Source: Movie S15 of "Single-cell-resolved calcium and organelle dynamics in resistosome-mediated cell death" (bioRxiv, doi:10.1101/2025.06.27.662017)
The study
The authors use a copper-inducible system in Nicotiana benthamiana leaves to switch on the pathogen effector AVRblb2. The sensor receptor Rpi-blb2 detects it and activates the helper immune receptor NRC4, which leads to hypersensitive cell death. They film markers of different cell structures in living leaf cells along the way.

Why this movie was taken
It follows a plasma membrane protein. Leaves transiently express Rpi-blb2, copper-inducible AVRblb2, the copper-responsive activator CUP2-p65, NRC4-GFP and SlSOBIR1-mCherry; copper was applied two days after agroinfiltration, before confocal imaging. Three panels show the same field at the cell periphery: left, SOBIR1-mCherry (magenta, plasma membrane protein marker); middle, NRC4-GFP (yellow, the helper receptor); right, merge. The clock (h:min:s) runs from -00:15:08 to 00:25:15, with 236 frames about 10 s apart; zero is a reference point the authors set from the NRC4-GFP signal, not the time of copper addition. Scale bar 5 µm.

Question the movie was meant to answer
Does the distribution or intensity of the plasma membrane protein marker change after NRC4 is activated, and if so how and when relative to any change in NRC4-GFP?

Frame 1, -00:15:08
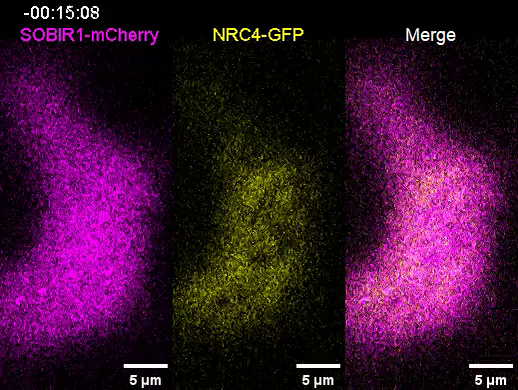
The cell surface here appears to be at rest: a leaf epidermal cell, probably a pavement cell, whose plasma membrane lies against its outer wall with a thin layer of cytoplasm beneath. SOBIR1, a receptor-like kinase that partners cell-surface immune receptors, marks the membrane. It forms a continuous, nearly even sheet because the focal plane grazes the curved cell face, and the soft margins are where the membrane curves out of focus.

NRC4, the helper receptor, is fainter and diffuse over much of the same area. It is patchier than SOBIR1, with dim gaps, which fits a mostly cytosolic protein in a thin cortical layer squeezed between vacuole, organelles and membrane. At this resolution, overlap in the merge cannot show that NRC4 is bound to the membrane.

From other work, Rpi-blb2 that senses AVRblb2 triggers NRC4 to assemble into a resistosome, which gathers in membrane puncta and is thought to let calcium in, leading to death. No distinct NRC4 puncta stand out from the noise yet. SOBIR1 has a few slightly brighter spots at one edge, possibly endosomes. Copper has already been given, so early signalling may be under way unseen. The test is whether SOBIR1 clusters, fades or is lost once NRC4 reorganises, and in what order.

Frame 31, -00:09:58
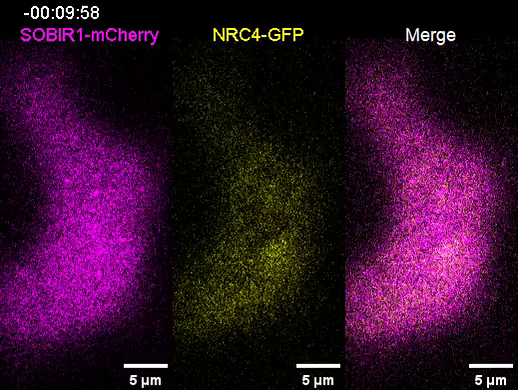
The cell still looks alive, with cortical cytoplasm on the move and no sign of NRC4 gathering into puncta. NRC4 forms broad streaks and patches that shift within a minute or so: a band crosses the cell face near -14:16, and a diagonal one appears by -11:42. This fits a soluble pool carried in cytoplasm that thickens and thins as strands and organelles slide under the membrane. Such streaming normally depends on myosin motors on actin, so ATP supply and cytoskeleton are probably intact.

The soft NRC4 patch present now surrounds a different kind of feature. Near the middle of the cell face a site about 1 µm wide stays slightly richer in NRC4 through most of this interval while the rest reshuffles, with a weaker excess of SOBIR1. Something stationary at the surface, perhaps a speck in the wall or an optical reflection, would do this, so it is poor evidence for resistosome clustering.

SOBIR1 keeps its continuous sheet and similar extent while NRC4 shifts beneath it, as expected for a membrane-anchored protein. One bright SOBIR1 spot beside the sheet at -14:16 is gone by -13:25, and the earlier edge spots have also gone; they may be moving endosomes, though their identity is unproven. Any NRC4 activation has not visibly altered this membrane marker.

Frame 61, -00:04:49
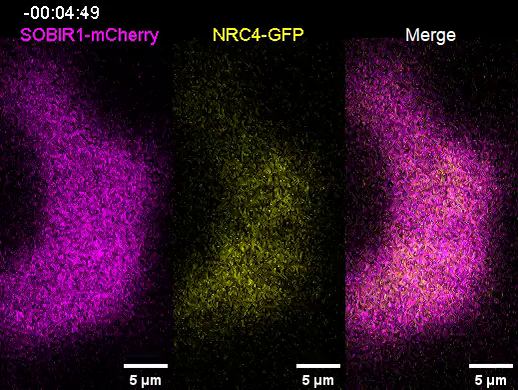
The cell still behaves as living and pre-collapse, with NRC4 mostly a mobile pool in cortical cytoplasm beneath a steady membrane. NRC4 brightens to a spot about 1 µm wide at -08:15, then a broad, brighter band takes over at -07:24. This band spreads out, and by now NRC4 lies in two diffuse areas with a dimmer zone between them. The spot lies on the stationary, slightly brighter site already present at -09:58, and it sinks into the surroundings when the band passes. It is therefore probably the same fixed surface speck rather than a brief NRC4 cluster.

At -07:24 NRC4 is excluded from an oval a couple of micrometres across, while SOBIR1 stays continuous over it. An organelle or a bulge of vacuole probably pressed the cytoplasm aside under intact membrane; it has gone by -05:41.

SOBIR1 shows neither lasting clustering nor clear loss. Its few small spots, including two at -05:41, come and go, as moving endosomes might. Continued cytoplasmic rearrangement argues against cell collapse, but cannot exclude NRC4 activation too sparse to see.

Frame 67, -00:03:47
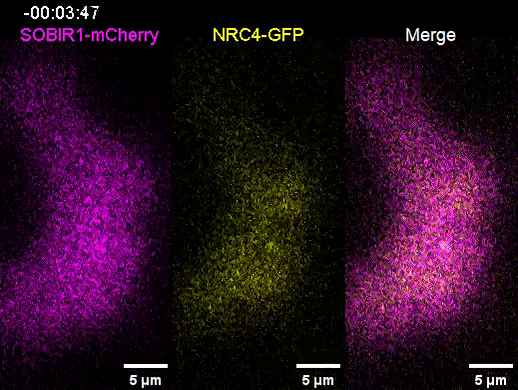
NRC4 is still mainly a mobile pool in the cortical cytoplasm, and the cell shows no sign of collapse. Over this minute the two NRC4-rich areas soften and partly join as the dim zone between them fills in, probably because cytoplasm spreads back under the membrane. A small NRC4-poor gap near the curved margin, seen at -04:39 and again now, fits an organelle displacing cytosol.

A tiny spot near the middle of the cell face now shows both NRC4 and SOBIR1, as it did more weakly at -04:29. It lies within about 0.5 µm of the stationary site that has been visible on and off since the start, long before any NRC4 clustering. A feature this old, fixed and bright in both markers is more probably a speck at the outer surface or an optical reflection than an early resistosome cluster.

SOBIR1 otherwise keeps its continuous sheet. Its weaker margins now are no more than a small focus shift toward the outer wall could produce, so they are not evidence of membrane loss; the same shift would make a surface speck clearer.

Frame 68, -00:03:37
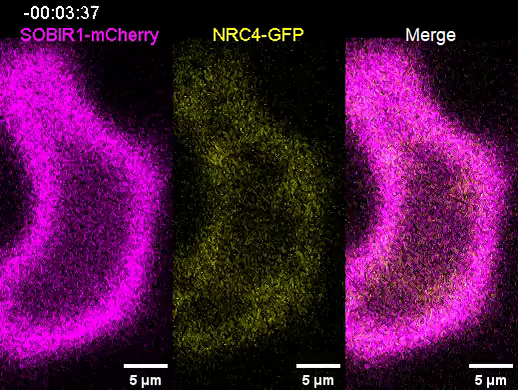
The optical section now cuts deeper into the same cell, so this jump is almost certainly a focus or tissue shift rather than membrane remodelling. Within 10 s SOBIR1 goes from a sheet to a broad, bright band outlining a rounded lobe with a narrower neck, as expected when the plane leaves the curved face and meets the steeper sides of a pavement cell lobe. This supports the earlier grazing-view reading.

NRC4 changes view at the same moment. It lies mostly just inside the SOBIR1 band, while the lobe's interior is dimmer in both markers. That fits a thin cortical cytoplasm around a central vacuole, with the cell's layout still intact.

SOBIR1's brighter margin therefore does not show recruitment, nor its dim centre loss, and intensities must be compared from a new baseline here. The fixed spot shared by NRC4 and SOBIR1 vanishes from both as the plane moves inward, as expected for something at the outer surface rather than inside the cell. No clear NRC4 puncta appear.

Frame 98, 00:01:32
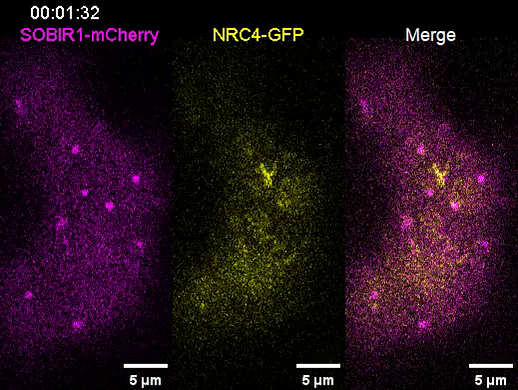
NRC4 now gathers into a cluster, the first reorganisation here consistent with resistosome formation. A focus toward the cell's neck first stands out of the diffuse pool at -00:11, is bright at zero and becomes a Y-shaped patch roughly 2 µm long by about 01:00. Local growth at one site favours assembly or recruitment over passing cytoplasm, though the shape could also follow an ER junction or membrane fold. The weaker spot nearer the middle of the face lies on the older fixed speck, so it is not a second cluster. Over the last half minute NRC4's layout also largely stops reshuffling, so cytoplasmic motility is probably failing as NRC4 clusters.

SOBIR1 also becomes punctate. Faint spots are present by -01:02, about 50 s before the NRC4 focus, and about nine are clear by 00:41. Unlike the earlier transient spots they hold their positions. They lie apart from NRC4's Y, but several carry a small local excess of NRC4, one from about -00:21, so the two proteins may share some sites. Elsewhere in N. benthamiana, immune elicitation drives SOBIR1 into larger, more static membrane microdomains (PMC8442688); these spots could be such domains, tethered sites or stalled endosomes.

SOBIR1's sheet dims from about -01:30 to -00:11 and partly recovers. The focal plane has been sliding back over the cell face, so this is not secure evidence of membrane loss, and some spots may have been unmasked.

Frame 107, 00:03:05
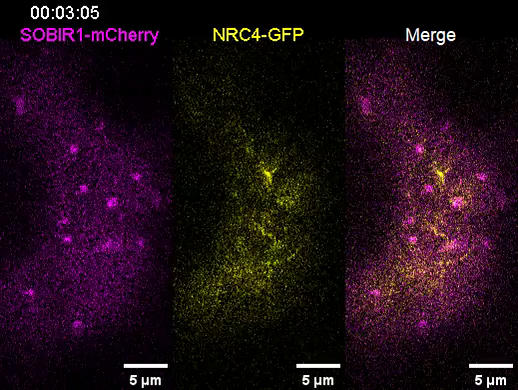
NRC4 is now forming branched and thread-like structures that stay put, rather than many discrete puncta. Its Y-shaped patch stays at the same site, broadening and then narrowing to a sharper three-armed form. Thin linear NRC4 streaks, already faint by 01:32, become clear by 02:03 in the central cell face and toward the curved margin, and are still present now. In companion recordings of other cells, NRC4 forms similar immobile threads and networks, and actin cables have mostly broken up by the time they appear. NRC4 filaments are therefore likelier here than cytosol channelled along actin, though membrane-bound NRC4 on ER remnants remains possible.

NRC4's overall layout now barely changes from minute to minute, unlike the reshuffling before zero, so cytoplasmic streaming has probably stopped here.

Most SOBIR1 spots keep their positions. They avoid NRC4's brightest structure, but about half carry a weaker local excess of NRC4, which suggests shared membrane sites. One extra SOBIR1 spot appears near the margin at 02:34, and one lies about 2 µm away at 02:44, then neither is seen; if these are the same endosome, it still moves a little. SOBIR1's sheet looks dimmer by 03:05 but remains continuous. Bleaching or slight defocus could explain that, so membrane loss is not established.

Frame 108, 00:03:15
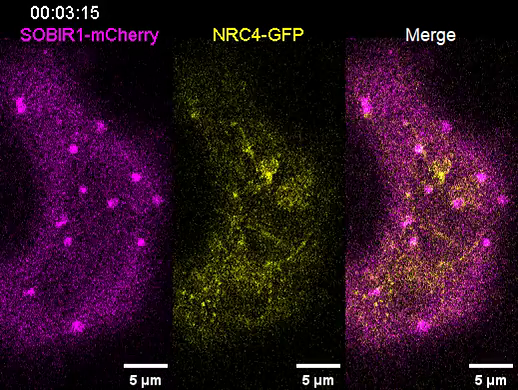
The optical section has probably shifted slightly deeper, and the new view shows the membrane still in place. SOBIR1 brightens along the lobe's sides within 10 s while its centre stays dim, too fast for new protein delivery. The dimming at 03:05 was therefore mostly defocus, not bleaching or membrane loss. About eleven SOBIR1 spots sharpen at largely unchanged positions, which supports fixed sites.

NRC4's three-armed patch now reads as a ring or cup about 2 µm across, with a bright base at the same site. The Y was perhaps a grazing cut through NRC4 around an organelle or vesicle, so it is weaker evidence for a resistosome cluster. The fine NRC4 streaks persist across the focus change, one straight in the central face and one curving toward a SOBIR1 spot at the margin. They resemble the immobile NRC4 threads of companion recordings and are probably NRC4 assemblies rather than passing cytosol.

Small NRC4 puncta also appear toward the neck and in the lower cytoplasm. Several coincide with SOBIR1 spots, while other spots, mostly at the margin, have little NRC4. They are better resistosome candidates if they persist, though the focus change may simply have revealed them.

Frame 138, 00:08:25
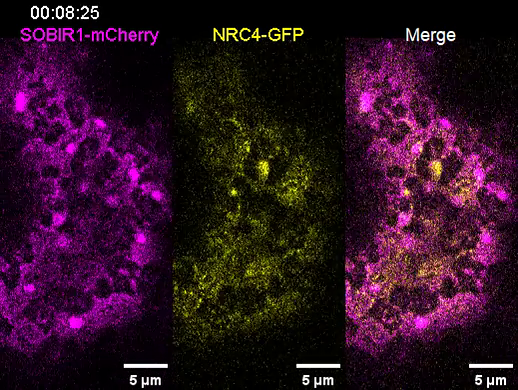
The cell's surface now loses its smooth organisation, the first break in SOBIR1's continuity. SOBIR1 stays an unbroken sheet through 05:50. Small round gaps then appear along the curved margin by about 06:40, and by 07:33 they ring the lobe. The section cuts deeper between 06:42 and about 08:05, so the central face is out of view and the gaps may only seem to start at the margin. With the face returning at 08:25, SOBIR1 is a mesh around dark gaps about 1-2 µm wide, while many fixed spots stay at their sites and several at the margin swell. The membrane is probably peeling off the wall in patches, or being pushed out of plane by vesicles or swollen organelles beneath it; in a companion recording the ER has broken into small round vesicles by zero. True holes are not shown.

NRC4 reorganised first, by roughly 6-7 minutes. Its cup tightens into one compact body, now flanked by gaps empty of both markers. A small NRC4 punctum nearby keeps its place and brightens, making it a better resistosome candidate. The central NRC4 streak breaks into short pieces after 05:50, but the curved one near the margin is still there at 06:31, so the threads do not all dissolve. Diffuse NRC4 remains, arguing against wholesale leakage so far.

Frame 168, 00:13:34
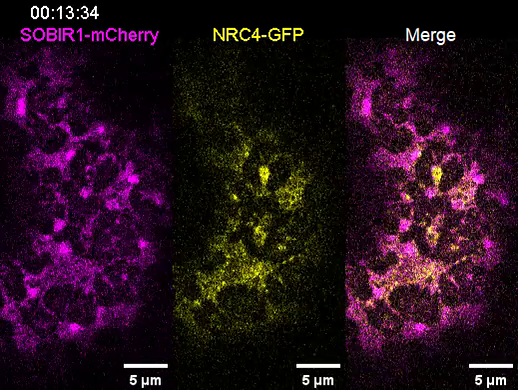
The cell's surface layer is now probably pulling away from the wall, leaving patches and threads anchored at fixed points. SOBIR1's small gaps widen and merge, mostly by 10:59, leaving coarse islands joined by thin bridges. Many bright SOBIR1 spots stay put at island corners and strand ends, so some may be membrane-wall attachment sites rather than stalled endosomes. In plasmolysed plant cells, Hechtian strands tether retracting membrane in this way (PMC7284614). Expanding vacuoles or swollen organelles beneath the membrane could produce similar gaps.

NRC4 now follows the same islands, and its diffuse signal fades at the neck and between them, as expected if cytoplasm is confined there. A strand carrying both markers runs from the large island toward a SOBIR1 spot at the margin. It follows nearly the course of the earlier curved NRC4 streak, so it may be that thread, now bridging a gap. The compact NRC4 body persists, and a second, ring-like one brightens by about 09:00 where the central streak had been, but the small punctum does not keep growing.

SOBIR1's dip at 10:08 recovers, so it is not lasting loss. After 10:59 the layout barely moves, so this round of surface remodelling has ended; the cytoplasm had already stopped streaming by about 01:30.

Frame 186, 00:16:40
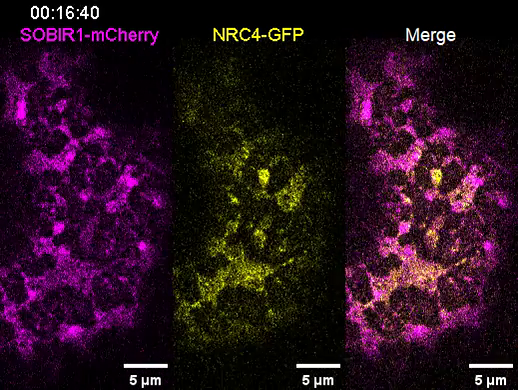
The cell's surface layer is now arrested: the SOBIR1 islands, bridges and gaps keep nearly the same layout for three minutes. Healthy streaming would have reshuffled the NRC4-bearing cytoplasm within a minute or so, so motility here remains stopped, perhaps through calcium overload, ATP loss or actin breakdown, none of which is measured. Fixed SOBIR1 spots at island corners still suit membrane-wall attachments.

SOBIR1 fades gradually until 16:30, then regains its brightness and sharp gap outlines within 10 s at 16:40. The same structures return in place, most strongly along the neck and curved margin. This is what slow drift toward the outer wall and then an abrupt return to a deeper plane would show, not membrane loss. The ring-like NRC4 body behaves oppositely, staying clear in the shallow view and weakening slightly on the return, so it probably lies near the outer face.

The compact NRC4 body persists without clear growth, and the straight strand remains. NRC4 still fills the large island, which argues against gross leakage of cytoplasm there, although smaller ion leaks would be invisible.

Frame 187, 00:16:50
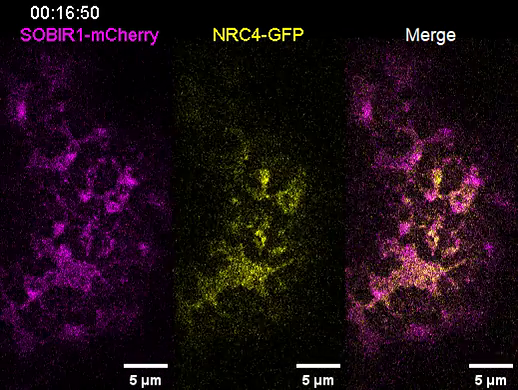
The cell's surface layer stays arrested, and this 10 s change is almost certainly a small focus shift toward the outer wall. SOBIR1 dims along the neck and curved margin, where the membrane slopes away, while the central islands and bridges keep their places and sharpen. Membrane loss would not be expected to spare the centre so neatly.

The shallower view supports patchy detachment: the islands are probably membrane still pressed to the wall with a little NRC4-bearing cytoplasm, and the gaps are where the surface has drawn inward. The straight strand is now seen running continuously out of the large island.

The compact NRC4 body looks longer, with a thin tail toward a fixed SOBIR1 spot, so it may be part of a fold or tether rather than an isolated resistosome cluster. The ring-like NRC4 body sharpens as the margin fades and overlaps some SOBIR1, which supports a position near the outer face.

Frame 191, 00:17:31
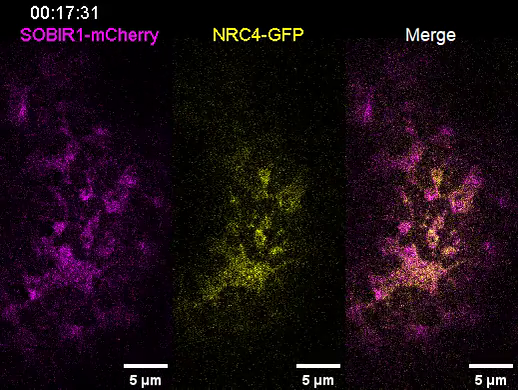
The cell's surface layer remains arrested, with the SOBIR1 islands, bridges and corner spots holding their places for another 40 s. This continued stillness fits failed cytoplasmic motility and islands anchored to the wall.

The only sizeable change comes in the last 10 s, when SOBIR1 dims and blurs across the whole field and NRC4's island edges soften too. Both markers changing together at fixed sites points to a small focus shift, not membrane loss. The faint NRC4 haze around the large island is therefore not good evidence of cytoplasm leaking out.

The compact NRC4 body dims by almost a third in that step while the ring-like one loses only about a tenth, so the two probably lie at different depths. The neck and curved margin fade more than the island, so the plane has again moved toward the outer wall, and the ring's persistence fits its place near the outer face. The compact body's tail is inconsistent between frames, leaving a fold or tether unproven. Neither body grows, so there is no new sign of resistosome assembly.

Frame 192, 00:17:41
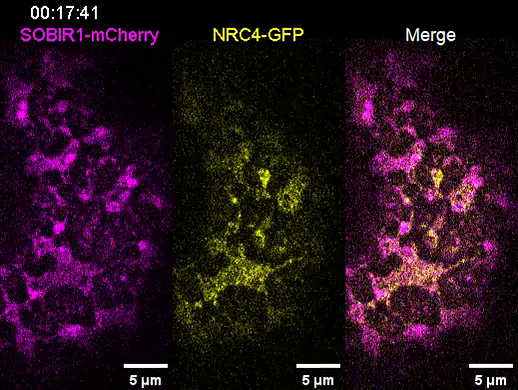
The cell's surface layer is still arrested and its membrane has not been lost. Within 10 s SOBIR1 regains its bright islands, bridges and corner spots at their earlier sites, from the neck to the curved margin. Delivery of new protein could not rebuild that pattern so fast, so the previous dimming was a focus shift.

NRC4's island edges sharpen too, and its strand again runs toward the fixed SOBIR1 spot at the margin. Cytoplasm therefore remains confined there, with no sign of gross leakage. The gaps have smooth, rounded borders, which would suit either membrane under tension between anchors or swollen compartments pressing from beneath.

The compact NRC4 body brightens by about two-thirds with SOBIR1, and its tail again reaches toward a SOBIR1 spot, making a fold or tether somewhat likelier. The ring-like body gains only about a tenth, which again suggests that it lies nearer the outer face. A small NRC4 punctum beside a SOBIR1 spot is sharper, but it was faintly present before, so refocusing explains it better than new resistosome assembly.

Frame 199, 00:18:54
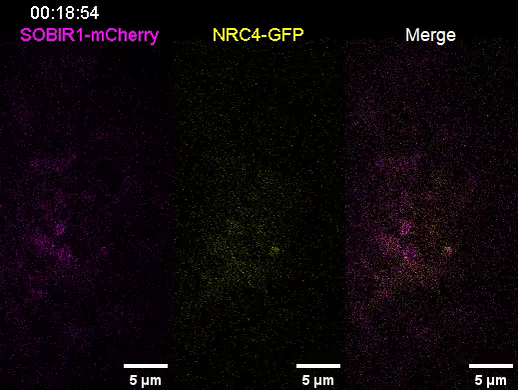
The cell's surface layer is probably slipping out of the optical section, rather than the cell destroying both proteins within a minute. SOBIR1 along the neck and curved margin is already dimming by 18:02, while on the large central island both markers hold. From 18:12 the island fades steeply in both, in step, and little is left by 18:54. Loss from the margins inward is what a plane leaving the top of a domed surface would show. That could be stage drift, or the cell sinking as it loses turgor late in cell death. In a companion recording with a membrane dye, dye and NRC4 also fade together over about a minute, some 14 minutes after zero. A repeat in a second cell favours collapse over chance drift, without proving it.

Acidification after vacuole rupture could quench GFP, but mCherry is much less acid-sensitive, so it explains the joint fading poorly. Membrane rupture with protein loss is not excluded.

The remnants keep their sites: a few SOBIR1 spots beside the large island, and a small spot carrying both markers that stands out from 18:12. It lies on the fixed speck seen in both markers since before NRC4 clustered, so it is not new resistosome assembly. The ring-like NRC4 body outlasts the compact one, still bright at 18:12, as expected if it lies nearer the outer face.

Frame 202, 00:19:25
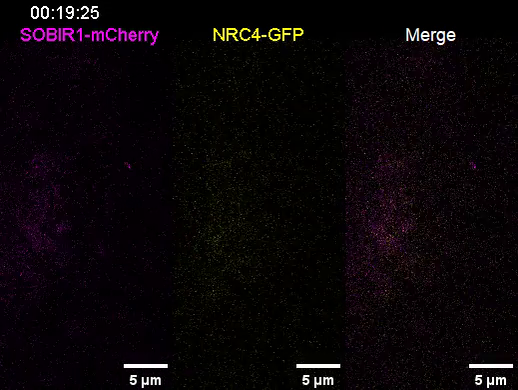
The cell surface keeps receding from the optical section, and the few moving objects left now suggest a fluid-filled space. The remaining SOBIR1 shrinks toward the patch beside the former large island, and NRC4's haze narrows over the same area, mostly by 19:14. This continued joint loss still fits a dome dropping out of focus, by drift or shrinkage of the dying protoplast, better than destruction of both proteins. The fixed speck that carried both markers has also almost gone by 19:04, so the plane has probably left the outer surface altogether.

Two small SOBIR1 spots appear away from the patch at 19:04, neither is seen at 19:14, and one lies about 5-6 µm from both sites at 19:25. None has evident NRC4. Unlike the earlier fixed spots, they behave like loose particles, perhaps membrane vesicles drifting where the surface has withdrawn. Whether they lie between wall and protoplast, in the vacuole or outside the cell is unknown, and residual streaming or debris could also explain them.

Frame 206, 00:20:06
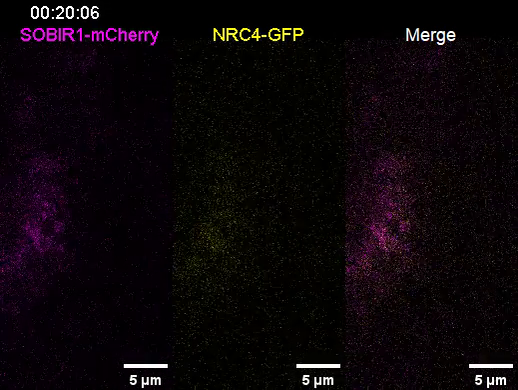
The surviving surface patch has not been destroyed: SOBIR1 brightens across it within 10 s at 19:35, dims by 19:55 and partly returns by 20:06, with its roughly 1 µm gap in the same place. NRC4's haze rises and falls there too. Fresh protein could not rebuild the same pattern so fast, so focus is probably wavering around a fixed layer. My account of continuous receding at 19:25 was too simple, and protein destruction is now less likely for this patch. Most of the former sheet is still missing, so wider membrane loss stays open.

The loose SOBIR1 spot shifts about 4 µm in 10 s, if it is the same object, and is lost by 19:45; a spot at the field edge at 19:55 may be it or another. Such jumps would suit a small vesicle diffusing in thin fluid, though residual streaming cannot be excluded. NRC4 forms no distinct puncta, so no new resistosome assembly is evident.

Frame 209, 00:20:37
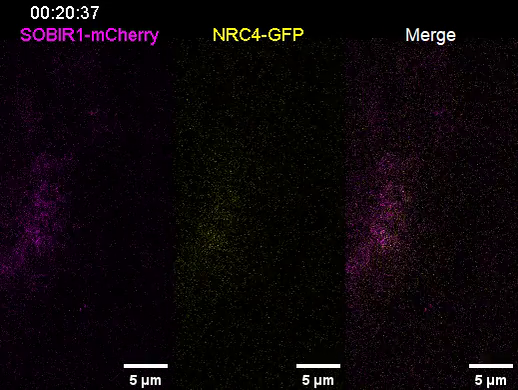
The surviving surface patch still holds its place, so this part of the cell surface is neither breaking up quickly nor recovering. SOBIR1 dims a little by 20:26 and partly returns by 20:37 at the same sites, while NRC4's haze stays faint over the same area. Such small joint swings are probably continued focus wavering. The roughly 1 µm gap is clear until 20:16, then its outer border fades into the noise. Slight defocus or slow slackening of the membrane could each explain that.

Two small SOBIR1 spots appear at 20:37, more than 20 µm apart and well away from the patch, without evident NRC4. Neither was there 10 s before, as expected for free vesicles or membrane fragments crossing a thin optical section. With at least two present at once, my earlier reading of a single spot jumping about 4 µm is insecure. NRC4 still forms no distinct puncta.

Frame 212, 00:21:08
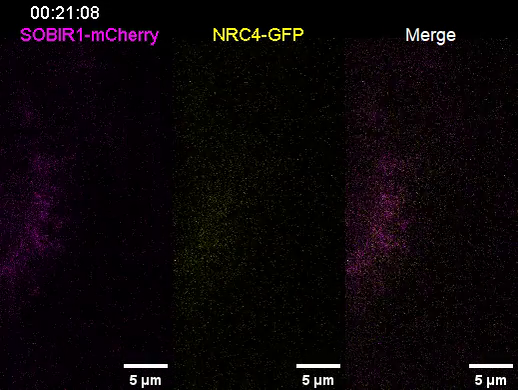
The remaining surface patch is still arrested and attached at the same place, with no sign of rapid breakdown or recovery. SOBIR1 keeps its outline throughout and is only slightly dimmer by 21:08, within the range of its earlier focus swings. The outer border of the roughly 1 µm gap shows again at 20:57 and, weakly, at 21:08. Its disappearance at 20:37 was therefore probably defocus or noise, and my suggestion of slackening membrane loses support.

NRC4's haze over the patch shows no consistent fading across this half minute. Cytosol steadily escaping a leaky protoplast should have lowered it, so there is no sign of such leakage here, although the haze is so weak that a slow loss could be missed. No NRC4 puncta form.

Both loose SOBIR1 spots are gone by 20:47, so neither was fixed to the surface for long. Brief crossings of the optical section by free vesicles or fragments remain likely, though spots this faint could partly be noise.

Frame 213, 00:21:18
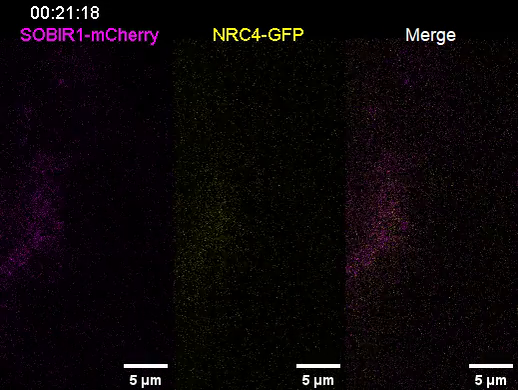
The remaining surface patch is still arrested and attached, and this 10 s step shows no clear breakdown or recovery. SOBIR1 keeps its main outline, a little dimmer but within its earlier swings, including a small spot at the patch's outer edge that has not moved, as expected for a fixed attachment site or stalled compartment. Toward the field edge, SOBIR1 now reads as a narrower slanting band with weaker signal beside it. That could be membrane drawing into a fold or ridge, but in so dim a patch a slight focus shift would look the same.

The roughly 1 µm gap is hard to make out again, in keeping with its earlier flicker. NRC4's haze stays over the patch almost unchanged, so slow cytosol leakage still has no support, and no NRC4 puncta form.

One small SOBIR1 spot appears well away from the patch, toward the former neck, without evident NRC4. It is probably another free vesicle or fragment crossing the optical section.

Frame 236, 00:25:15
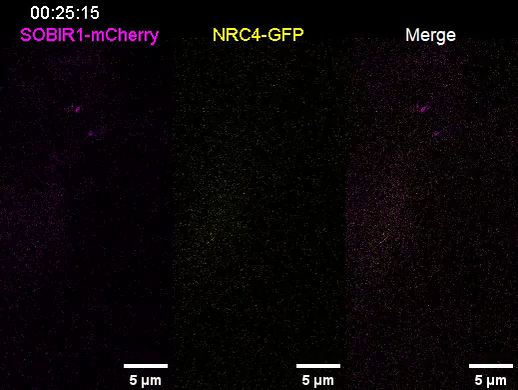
The last surface patch gradually loses definition, so the cell's remaining membrane is either leaving focus or slowly losing its order, with no recovery by the end. SOBIR1's slanting band survives to 21:59 and softens by 22:40. From 23:53 the patch is a weak, blurred haze, so the fold I considered at 21:18 gains no support.

NRC4's haze and SOBIR1's signal over the patch fall by similar amounts, each to roughly half. Leakage of cytosol or acid quenching of GFP should hit NRC4 first, so neither explains this well. A thin surface layer slipping slowly out of focus fits a shared decline better. Bleaching of both markers or slow breakdown of the patch could contribute, and part of the final haze may be autofluorescence from dying tissue.

Loose SOBIR1 spots keep crossing the section away from the patch: a bright pair at the field edge at 22:30, one at 24:13, and several in the last half minute. Two short streaks, about 3-4 µm apart and without evident NRC4, lie toward the former neck at 25:15, where single spots lay in the two frames before. They are probably drifting vesicles or fragments. NRC4 forms no puncta. Overall, lasting SOBIR1 disruption followed NRC4's reorganisation by minutes; its final dimming cannot be equated with protein loss.

